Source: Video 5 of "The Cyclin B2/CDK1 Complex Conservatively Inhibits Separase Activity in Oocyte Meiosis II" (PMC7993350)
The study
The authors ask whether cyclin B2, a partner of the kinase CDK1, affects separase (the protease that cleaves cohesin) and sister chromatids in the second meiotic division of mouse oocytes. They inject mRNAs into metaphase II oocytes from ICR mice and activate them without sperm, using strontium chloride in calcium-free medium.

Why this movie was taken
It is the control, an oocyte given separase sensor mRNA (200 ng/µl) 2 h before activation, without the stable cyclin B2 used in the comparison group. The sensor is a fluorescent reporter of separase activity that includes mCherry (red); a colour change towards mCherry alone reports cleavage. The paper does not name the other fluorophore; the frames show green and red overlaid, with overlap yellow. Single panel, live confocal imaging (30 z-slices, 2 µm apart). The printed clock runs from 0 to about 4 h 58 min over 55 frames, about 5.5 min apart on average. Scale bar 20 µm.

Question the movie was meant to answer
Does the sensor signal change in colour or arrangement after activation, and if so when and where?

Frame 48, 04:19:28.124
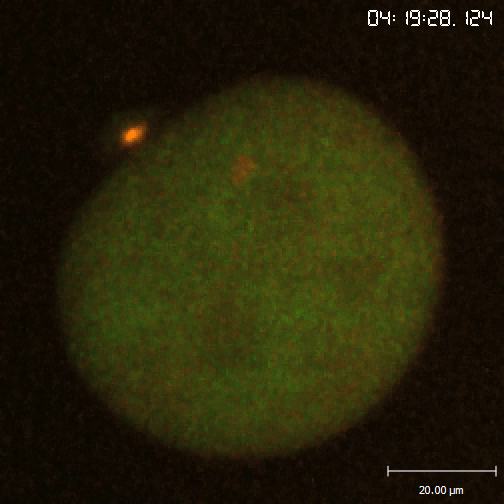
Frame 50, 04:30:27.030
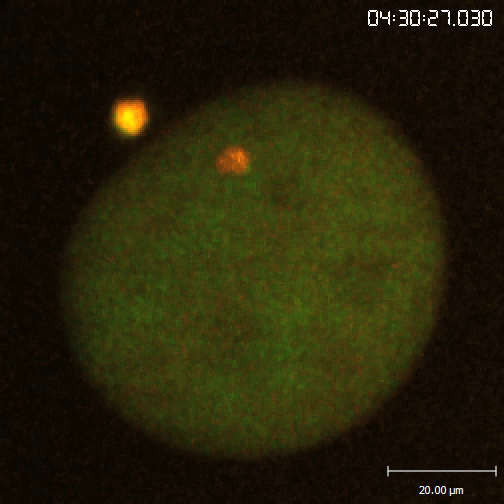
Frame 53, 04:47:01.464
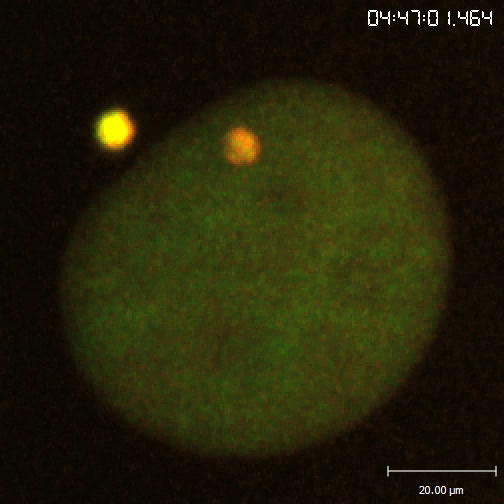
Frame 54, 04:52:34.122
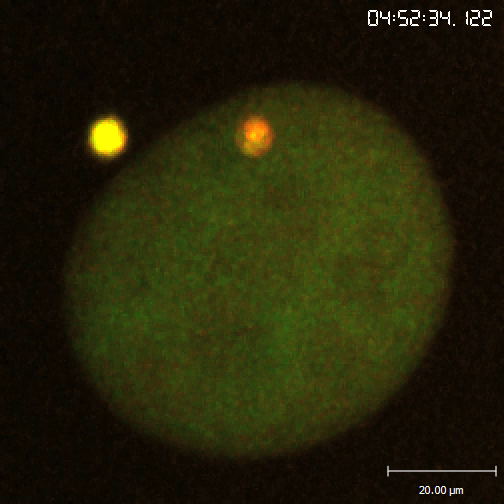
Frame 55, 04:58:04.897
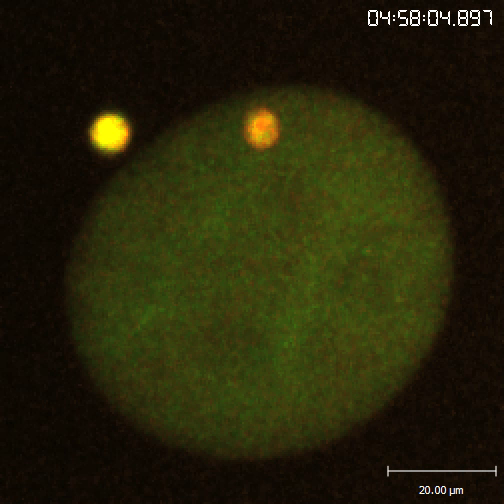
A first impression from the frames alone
Sister chromatin sets regain different kinds of sensor: both fluorophores in the polar body, mainly mCherry in the egg. Seen: both sets are mCherry-dominated at frame 48. By frame 50 both are larger and brighter, but the polar body set carries strong signal from both fluorophores and is near saturation by frame 51, while the egg set gains mostly mCherry and its second fluorophore rises only slowly. Inference: a general recovery of nuclear import should load both sets with the same sensor. The difference suggests that the egg loads mainly sensor that is already cut, or still cuts it, while the polar body loads intact sensor. Separase may therefore switch off sooner, or be scarcer, in the polar body. Other explanations are import of a freed fragment, local proteolysis differences, concentration into a nucleus from a tiny cytoplasm, or mCherry saturation exaggerating the ratio.

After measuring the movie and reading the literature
Overlay exaggerates polar body versus egg colour
In one mouse egg, the polar body nucleus turns bright yellow while the egg nucleus stays orange, but the overlay hides weak green and clips strong red, so most of the contrast is display, with a smaller colour difference left whose cause was not tested.

Tests that could decide the biological claim were not possible: there is one egg, a clipped merged display, no raw stacks, no non-cleavable sensor and no separase inhibitor. What follows narrows the claim.

When the egg finishes meiosis II, one chromatid set enters the second polar body and one stays. The sensor, H2B-mCherry-RAD21-EGFP (Fig. 3A), loses green when separase cuts it. The first reader saw both sets red at frame 48, then a yellow polar body and an orange egg nucleus, and suggested that separase stops sooner in the polar body.

The brightening is real in both sets. The colour is not a fair reading. Polar body red is clipped in 99-100% of core pixels from frame 50, and green in 95-100% from frame 51. mCherry is drawn orange, which sets a green floor at half of red: 11 of 1,559,307 bright pixels fall below it. The overlay keeps the brighter channel rather than adding them: egg green does not follow red below the crossover in 10 of 10 frames, while the polar body control does in 6 of 6, and movie 4, with separate channels, matches a maximum (139 against 137) and not a sum (201). So egg EGFP is hidden in most bins at frames 49-50, and the statement that the egg first loads mainly mCherry cannot be tested.

A smaller difference survives. In unsaturated bins, green/red is higher in the polar body in 5 of 5 readable frames, 0.71 against 0.56 at frame 51 and 0.74 against 0.67 at frame 55. It rests on 4-6 polar body rim bins per frame and overlaps at frame 55.

My preferred cause, untested, is dilution of old cut sensor by newly loaded two-colour sensor, sooner and more strongly in the polar body. Green returns in both nuclei, and both stay below uncut-sensor chromatin in movie 6 (0.98-1.24). Against it: the curves flatten after frame 52 without clearly closing, so a simple lag fits only roughly; the fading polar body halo looks small; and with H2B-mCherry alone the egg nucleus is larger. Earlier separase shutdown is not excluded, about 8-10%.

No other movie repeats the condition (0 of 4 opened). The source figure shows the contrast at 264-270 min without comment. The nearest opened paper, PMC12017502, uses this sensor design in meiosis I without this comparison in the passages read. Mainly a display artefact.

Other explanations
1. Separase stops sooner, or is scarcer, in the PB. For: higher G/R in PB in 5 of 5 readable frames, gap not clearly closing. Against: the key frames 48-50 are masked; egg green rises too; dilution predicts the same sign. Deciding tests (non-cleavable sensor, separase inhibitor, raw stacks) are not available. About 10%.
2. Residual gap is purely measurement (PB rim bins against egg core bins, red/green offsets up to 3 px at f51-55, cytoplasm haze). For: 4-6 PB bins per frame, overlap at f55. Against: same sign in 5 of 5 frames. About 15%.
3. Freed EGFP fragment enters the PB nucleus. For: cleavage must release it. Against: does not explain the parallel rise of H2B-mCherry. About 8%.
4. Depth or translation differences between PB and egg. For: no stacks or translation block. Against: depth should move both channels mostly together. About 7%.

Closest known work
Nearest: PMC12017502 (opened, passages). Same: H2B-mCherry-Scc1-eGFP sensor in mouse oocytes, yellow to red on cleavage because eGFP leaves for the cytoplasm; eGFP/mCherry quantified on chromatin. Differs: meiosis I, profiles aligned to first polar body extrusion; no PB versus egg reload comparison in the passages read.
PMC12436617 (opened, passages): Scc1 sensor in mouse oocytes and separase control in meiosis I and II; no such comparison in the passages read.
PMC4191886 (opened, passages): H2B and centrosomal sensors in cultured cells, local separase activity; no daughter nucleus comparison in the passages read.
PMC11048197 (not opened, abstract only): FRET separase sensor over the cell cycle.
Left as new: only an unexplained 10-31% G/R gap in one egg.

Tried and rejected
Aperture totals and core G/R in PB: clipped. Additive unmixing, G minus R/2 as GFP: contradicted by a check slopes and movie 4. Clipped-disc fits for PB red: depend on blur. Halo mass balance: thin PB and thick egg not comparable. Egg own-channel centroids at f49-50: red/green centroids differ by 9-11 px because green is only floor and cytoplasm, so those ratios were dropped. Movie 3 segmentation: crop cuts the PB at the top, so only the uncropped view and Fig. 2A are used.

